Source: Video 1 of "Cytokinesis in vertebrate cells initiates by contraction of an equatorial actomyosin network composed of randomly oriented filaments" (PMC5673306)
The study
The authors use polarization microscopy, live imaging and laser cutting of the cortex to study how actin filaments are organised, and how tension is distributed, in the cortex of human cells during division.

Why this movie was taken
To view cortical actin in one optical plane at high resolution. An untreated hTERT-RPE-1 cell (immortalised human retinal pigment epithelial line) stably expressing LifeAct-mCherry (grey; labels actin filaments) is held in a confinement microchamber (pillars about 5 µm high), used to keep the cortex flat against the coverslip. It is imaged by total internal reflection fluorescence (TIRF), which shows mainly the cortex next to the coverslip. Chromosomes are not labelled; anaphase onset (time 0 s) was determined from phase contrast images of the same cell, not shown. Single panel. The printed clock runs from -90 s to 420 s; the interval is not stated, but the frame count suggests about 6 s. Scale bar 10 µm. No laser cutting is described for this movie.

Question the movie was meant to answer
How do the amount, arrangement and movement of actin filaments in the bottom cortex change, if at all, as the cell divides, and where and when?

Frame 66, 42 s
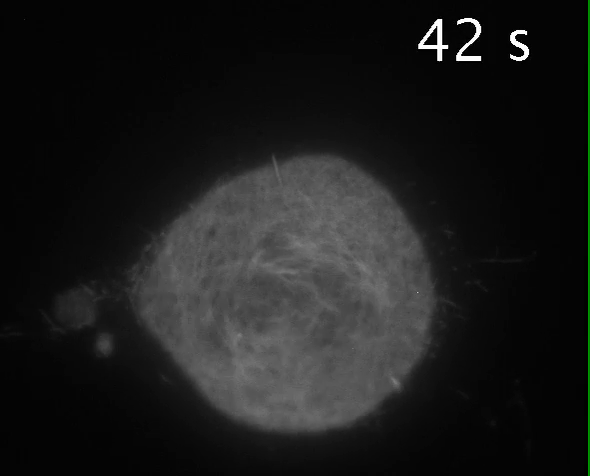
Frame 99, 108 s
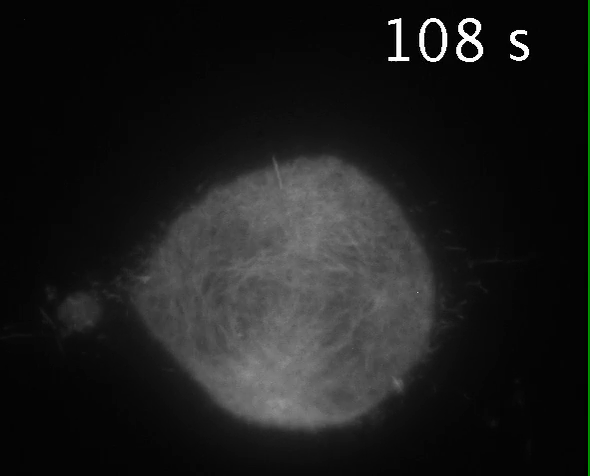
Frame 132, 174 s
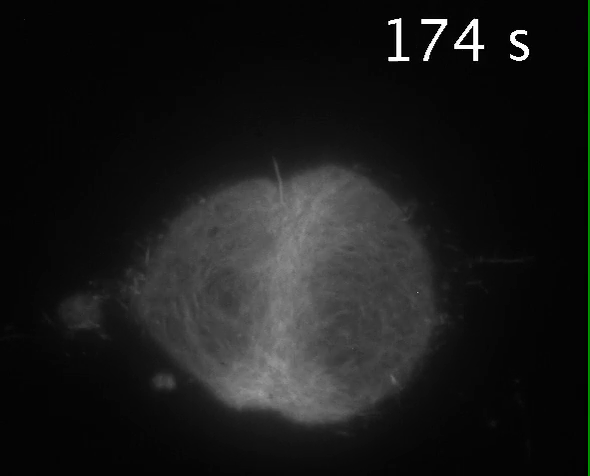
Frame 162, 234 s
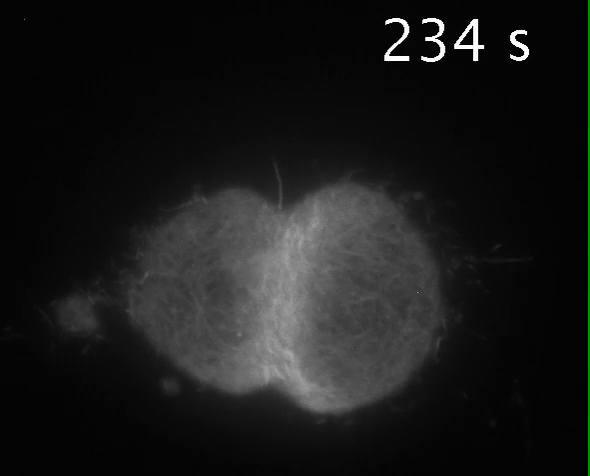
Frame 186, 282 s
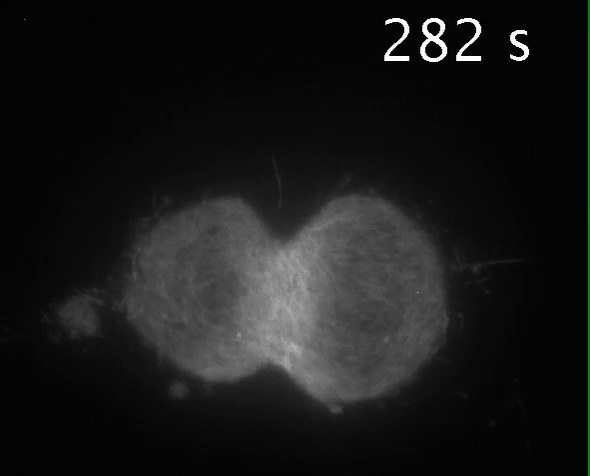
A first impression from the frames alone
The actin-poor patches move poleward while the cortical texture drifts toward the equator. Seen: the single dim centre is replaced by two dim patches flanking the band. The smaller daughter's patch lies close to the midline at about 84-96 s and clearly nearer the pole by about 144-156 s. By eye this is a shift of several micrometres, with curved strands still around it. The notes measured cortical texture drifting the opposite way, toward the equator, at well under 1 µm in this time. Inference: the patch is therefore not a piece of cortex carried by flow. It may be the footprint of something moving inside the flattened cell, such as a chromosome mass or aster, that locally lowers cortical actin or lifts the membrane. Known from other work: anaphase chromatin and kinetochores can signal to soften nearby polar cortex. The equatorial gain filling one side of the patch could mimic part of the shift, so both edges need tracking.

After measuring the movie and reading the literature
Dim actin patches: several-µm poleward migration not supported
In the one dividing human cell filmed, two dimmer patches flank the bright actin band at the equator, but their apparent several-micrometre move toward the poles is mainly the band filling in one side and the darkest spot switching between two dips, leaving only a small early shift of about 1 µm that is not fully explained.

This rests on one cell with two patches. The deciding test, overlaying the same cell's chromosomes, could not be run because the phase contrast and any DNA or membrane label are absent.

During anaphase the bottom cortex changes from one dim centre to a bright equatorial band with a dim area on each side. That is real. The claim that the dim areas then travel several micrometres poleward at 84-174 s, against the cortical flow, is not supported in either patch.

In the smaller daughter the darkest point does lie 2.4-3.2 µm nearer the pole at 144 s than at 84 s. But it jumps. Two dips, near x=217 and x=250, coexist, and the deeper one switches between 84 and 96 s; other row bands switch earlier or later. From 96 s the poleward edge stays near x=208 while the equatorial edge retreats about 3 µm as the band fills in. The dip then moves 0.55 µm toward the equator from 96 to 156 s, close to the texture drift. The larger daughter's patch stays within about 0.5 µm.

Models in which the earlier brightness pattern is fixed in space, with a growing band and fading poles, reach the same end positions, but differ from the data and each other in when the left dip jumps. The same tracker follows a truly moving dip inserted into the model.

Some measurements go the other way. From 24 to 84 s the left inner dip creeps 1.3 µm poleward with both edges, while the texture moves toward the equator. Models started from 0-24 s do not reproduce this; one started from metaphase does. The right dip shifts 1.1 µm between 36 and 132 s, about half of it or more reproduced by the models. A small early footprint of moving chromosomes therefore cannot be ruled out.

Later, chromosomes fit poorly: in 14 other RPE-1 cells chromatin masses separate from about 8 to 12.5 µm between 100 and 180 s, whereas the patches start 13.8 µm apart and end 12.3 µm apart. The largest fractional actin loss is further poleward and does not sweep outward, in line with the polar decline the paper plots.

Why the centre is dim is untested. Other confined cells show dim bottom areas and dark columns through the depth (Fig. 3B, C), so exclusion of cytoplasmic LifeAct is plausible; metaphase lift-off is not excluded. DNA-dependent basal clearing is already published for flat HeLa cells (PMC8490981).

Verdict: patches seen; sustained migration not supported; cause unknown.

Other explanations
(a) Footprint of moving chromatin or aster lowering cortical actin, about 12%. For: early left creep against flow at 24-84 s, when chromatin separates; DNA-dependent basal clearing in flat HeLa cells (PMC8490981); crescent-like dim areas in Fig. 3B, C. Against: over 24-84 s the two dips shift unequally, 1.3 µm left and 0.2 µm right, whereas chromatin-chromatin distance reaches about 7 µm by then; from 100 to 180 s chromatin separates from about 8 to 12.5 µm (Fig. 1-fig. supp. 2B, n = 14 other, unconfined cells, read by eye) while patch spacing goes from 13.8 to 12.3 µm. Fractional loss since 0-24 s is greatest further poleward (x about 370-390, 175-205) and does not sweep outward.
(b) Moving shadow: chromosomes or spindle exclude cytoplasmic LifeAct, about 13% for the motion, plausible for the dimness itself. For: dark columns through the depth in Fig. 3B, C. Against the motion: same timing mismatch.
(c) Membrane lift-off: not excluded for the metaphase dimness (fine-texture CV 0.035 in the centre against 0.041-0.047 at -60 s; at 0 s 0.037 against 0.037-0.047, not distinct). In anaphase the patches keep contrast (0.041-0.046 against 0.029-0.040 at the poles), which argues against it there.
(d) Poleward cortical flow: not seen; flow is equatorward at x=210-250 and 330-350 up to 156 s.
(e) Technical: repeats removed; outline centroid x 290.9-292 from 30 to 174 s. Compression may bias displacement toward zero; the substrate-fibre drift check was too noisy.

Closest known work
Nearest: PMC8490981 (EMBO Rep 2021; opened at passages): actomyosin clears from basal cortex under anaphase DNA in flat HeLa cells forced into monopolar exit (51% of control cells), Aurora B dependent. Same: basal LifeAct near chromatin. Differs: DNA labelled, forced exit, true clearance; here no DNA label, bipolar anaphase, no supported migration. PMC8065111 (Nat Commun 2021; opened at passages): LifeAct falls at the poles via astral microtubules/CLIP170; same polar loss, no patches. PMC7401816 (JCB 2020; abstract only): dynein-mediated polar myosin II removal in C. elegans. Rodrigues et al. 2015 (kinetochore PP1-Sds22) not found by search; known only through citations in the two opened papers. Left as new: nothing established; only an unexplained early shift of about 1 µm in one cell.

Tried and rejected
Band plus two Gaussian dips: parameters hit bounds, unstable, not used. First null without a polar trend fitted poorly after 120 s. Half-depth poleward edges unreliable once shoulders fall to a few grey levels, especially right after 140 s. 2D tracking at the finer filter hopped between sub-dips; one 132 s reading at the coarser filter was misplaced. Drift check on a substrate fibre too noisy. Repeat null with other baselines and smooth gain weakened the case for the early window and is reported (last part of its printout, including a finer flow measurement, was cut off and is not used).

